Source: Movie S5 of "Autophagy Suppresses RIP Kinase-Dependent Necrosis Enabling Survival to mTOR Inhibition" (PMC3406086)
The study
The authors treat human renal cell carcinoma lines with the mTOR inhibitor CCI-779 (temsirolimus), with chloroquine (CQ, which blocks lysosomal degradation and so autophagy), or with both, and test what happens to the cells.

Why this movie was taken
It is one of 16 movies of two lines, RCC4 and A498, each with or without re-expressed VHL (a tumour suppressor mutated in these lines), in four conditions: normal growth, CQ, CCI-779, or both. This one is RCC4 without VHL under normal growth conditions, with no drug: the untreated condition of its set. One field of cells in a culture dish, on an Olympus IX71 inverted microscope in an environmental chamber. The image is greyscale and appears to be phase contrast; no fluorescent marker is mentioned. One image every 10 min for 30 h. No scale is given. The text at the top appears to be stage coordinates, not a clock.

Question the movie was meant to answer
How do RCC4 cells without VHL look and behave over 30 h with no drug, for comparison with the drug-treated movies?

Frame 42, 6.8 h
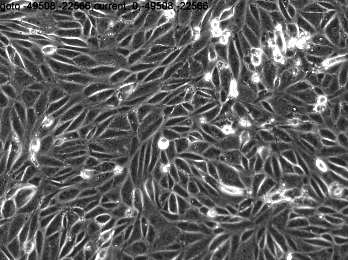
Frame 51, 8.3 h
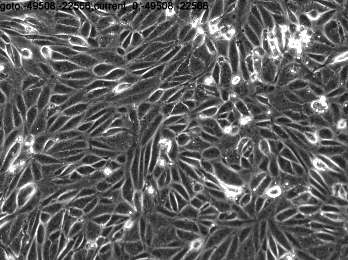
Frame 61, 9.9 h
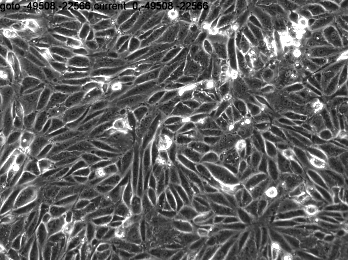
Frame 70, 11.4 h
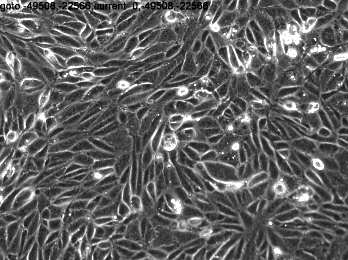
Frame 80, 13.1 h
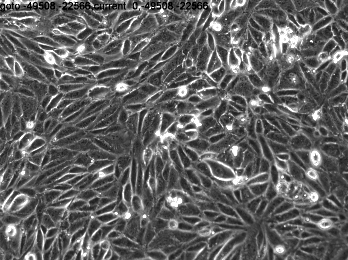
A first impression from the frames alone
A long-lived full aster of cells dissolves into a parallel band, with bright compact bodies at its centre only late. Seen: slender cells radiate from one dark point from about 6 h, most clearly at 9-18 h, with no obvious rounded cell at the centre in the sampled frames. From about 19.6 h to 23.9 h small bright bodies lie at or very near the former centre. By 23-25 h the star is no longer clear and cells there run mostly side to side. The summary stopped at about 18 h and so missed this later stage. Established: ordered layers of elongated cells carry alignment defects that can concentrate stress, and in some epithelia defects correlate with extrusion. Inference: the aster may compress its centre for many hours before a cell is lost or debris collects there, or a cell lost there may release the convergent order. Either way the rosette came before any bright body, so it is not simply closure around a dying cell.

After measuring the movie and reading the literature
Long-lived star of cells; death link unproven
In one undrugged layer of kidney cancer cells, one star of cells pointing at a single spot formed from a meeting line and lasted about 11 to 15 hours before giving way to looser side-to-side order; two bright bodies, one early and one late, formed near its middle, which is no clear excess over chance, and whether they had any part in its end is untested.

Not tested, first: what forms, holds or ends this star, and whether its centre is under compression. That would need stress imaging, matrix staining, a death marker and many asters; here there is one.

In this untreated field of RCC4 cells, slender cells in the lower right come to point at one spot like spokes. Early on there is a dark, roughly horizontal seam with cells fanning away from it. In frames 51-117 (8.3-19.3 h) radial alignment about a nearly fixed centre stays above the movie's 99.9th percentile, and the director winds mostly by +1, with some rings at +1/2. By about frame 144 alignment is below half its peak and cells there run side to side, loosely. Drift is about 2 px.

The late bright body forms in place: an outline at the core, blebs at frame 117, a compact body at 118. It is not the first. A smaller one arises about 12 px from the centre at frame 64, next to an apparently dividing cell, and is gone by frame 72 while the star strengthens.

Did a body end the star? With bright pixels masked, alignment falls from frame 92, partly recovers by 132 and collapses near 140. Against that reading, unmasked alignment crosses its threshold at frame 118 exactly. Is the core a death trap? One birth was detected within 20 px against 1.2 expected, three within 30 px against 2.8; the detector missed the frame-64 body and probably counts some divisions. Across the field, 108 births do not favour radial sites. Flow is within the spread at random points, but weakly inward before the late body, and the method under-reads near the core. Compression is therefore neither shown nor excluded. The star did precede any bright body at its centre, so it is not closure round a dying cell.

Five other movies all show shorter radial runs, 13-44 frames at a threshold where this one lasts 93; on a smaller ring the lead narrows to 69 against 21-41. The S1 and S6 ones, seen in eight frames each, loosened without a compact bright body at the centre, though S1 had a partly rounded cell about 12 px away at frame 28.

The paper uses the movie as a no-drug reference, with one still in Figure S1B. Nearest opened work imposes +1 defects on fibroblasts; stable half-integer defects and death at defects are reported in myoblasts and glioma. What is left is one spontaneous, long-lived +1 aster in an unconfined carcinoma layer.

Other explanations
1. The aster compresses its core until a cell is lost. For: late body forms in place after about 11 h of star; weak inward flow just before. Against: birth counts near chance, no enrichment of 108 births at radial sites, flow within random spread. Not excluded; about 0.18. 
2. Loss at the core releases the star. For: unmasked R crosses its threshold at frame 118, masked R falls across frames 110-120. Against: decline from frame 92, rebound to 0.38 at frame 132 with the body present, collapse around 140; the frame-64 body had no such effect. About 0.1. 
3. Closure around a dying cell. Against: no bright body at the centre in frames 31-62 as the star forms. About 0.03. 
4. Debris drifts in. Against: blebbing and brightening in place in frames 116-118. About 0.03. 
5. Drift, splice or focus artefact. Against: a check. About 0.01. 
Matrix pinning at the seam could explain the long life under any of these; untestable here.

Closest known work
Nearest opened: PMC10372565 (keyword passages): fibroblasts on ridges that impose +1 defects; density rises at +1 cores without collective inward migration. Same: +1 centre in elongated cells, no inflow beyond background. Differs: imposed pattern. 
PMC13594122 (passages): primary myoblasts, a subset of half-integer defects stable for the whole experiment, attributed to matrix remodelling. Same: long-lived stationary defect. Differs: charge, cell type. 
PMC10019763 (passages): C2C12 bilayering at +1/2 defects; integer asters or spirals under confinement. Differs: ours is unconfined. 
PMC12247727 (passages): glioma cultures, apoptosis about 30% up at -1/2 and about 33% down at +1/2 heads. Same: cancer cells, death at defects. Differs: half-integer, caspase marker. 
PMC10112887: abstract only. PMC5439518 and PMC7612693: could not be opened, known only through citing papers. 
Left as new: one spontaneous, unconfined +1 aster in a carcinoma line with an 11-15 h life.

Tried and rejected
Excess births at the aster: not found (1 against 1.23 within 20 px; low power). Enrichment of 108 births at radial sites: not found. Inflow: none beyond random points, though weakly inward before the late body and under-read near the core. First cross-movie comparison used a contrast-weighted R, biased towards the high-contrast main movie; replaced by a unit-director version. There, on the smaller 5-18 px ring, the lead shrinks to 69 frames against 21-41 above 0.5. Clean splitting into two +1/2 defects: charges near the core too noisy to show it. Not run: per-cell tracking, cell density, death counts at asters in other movies.

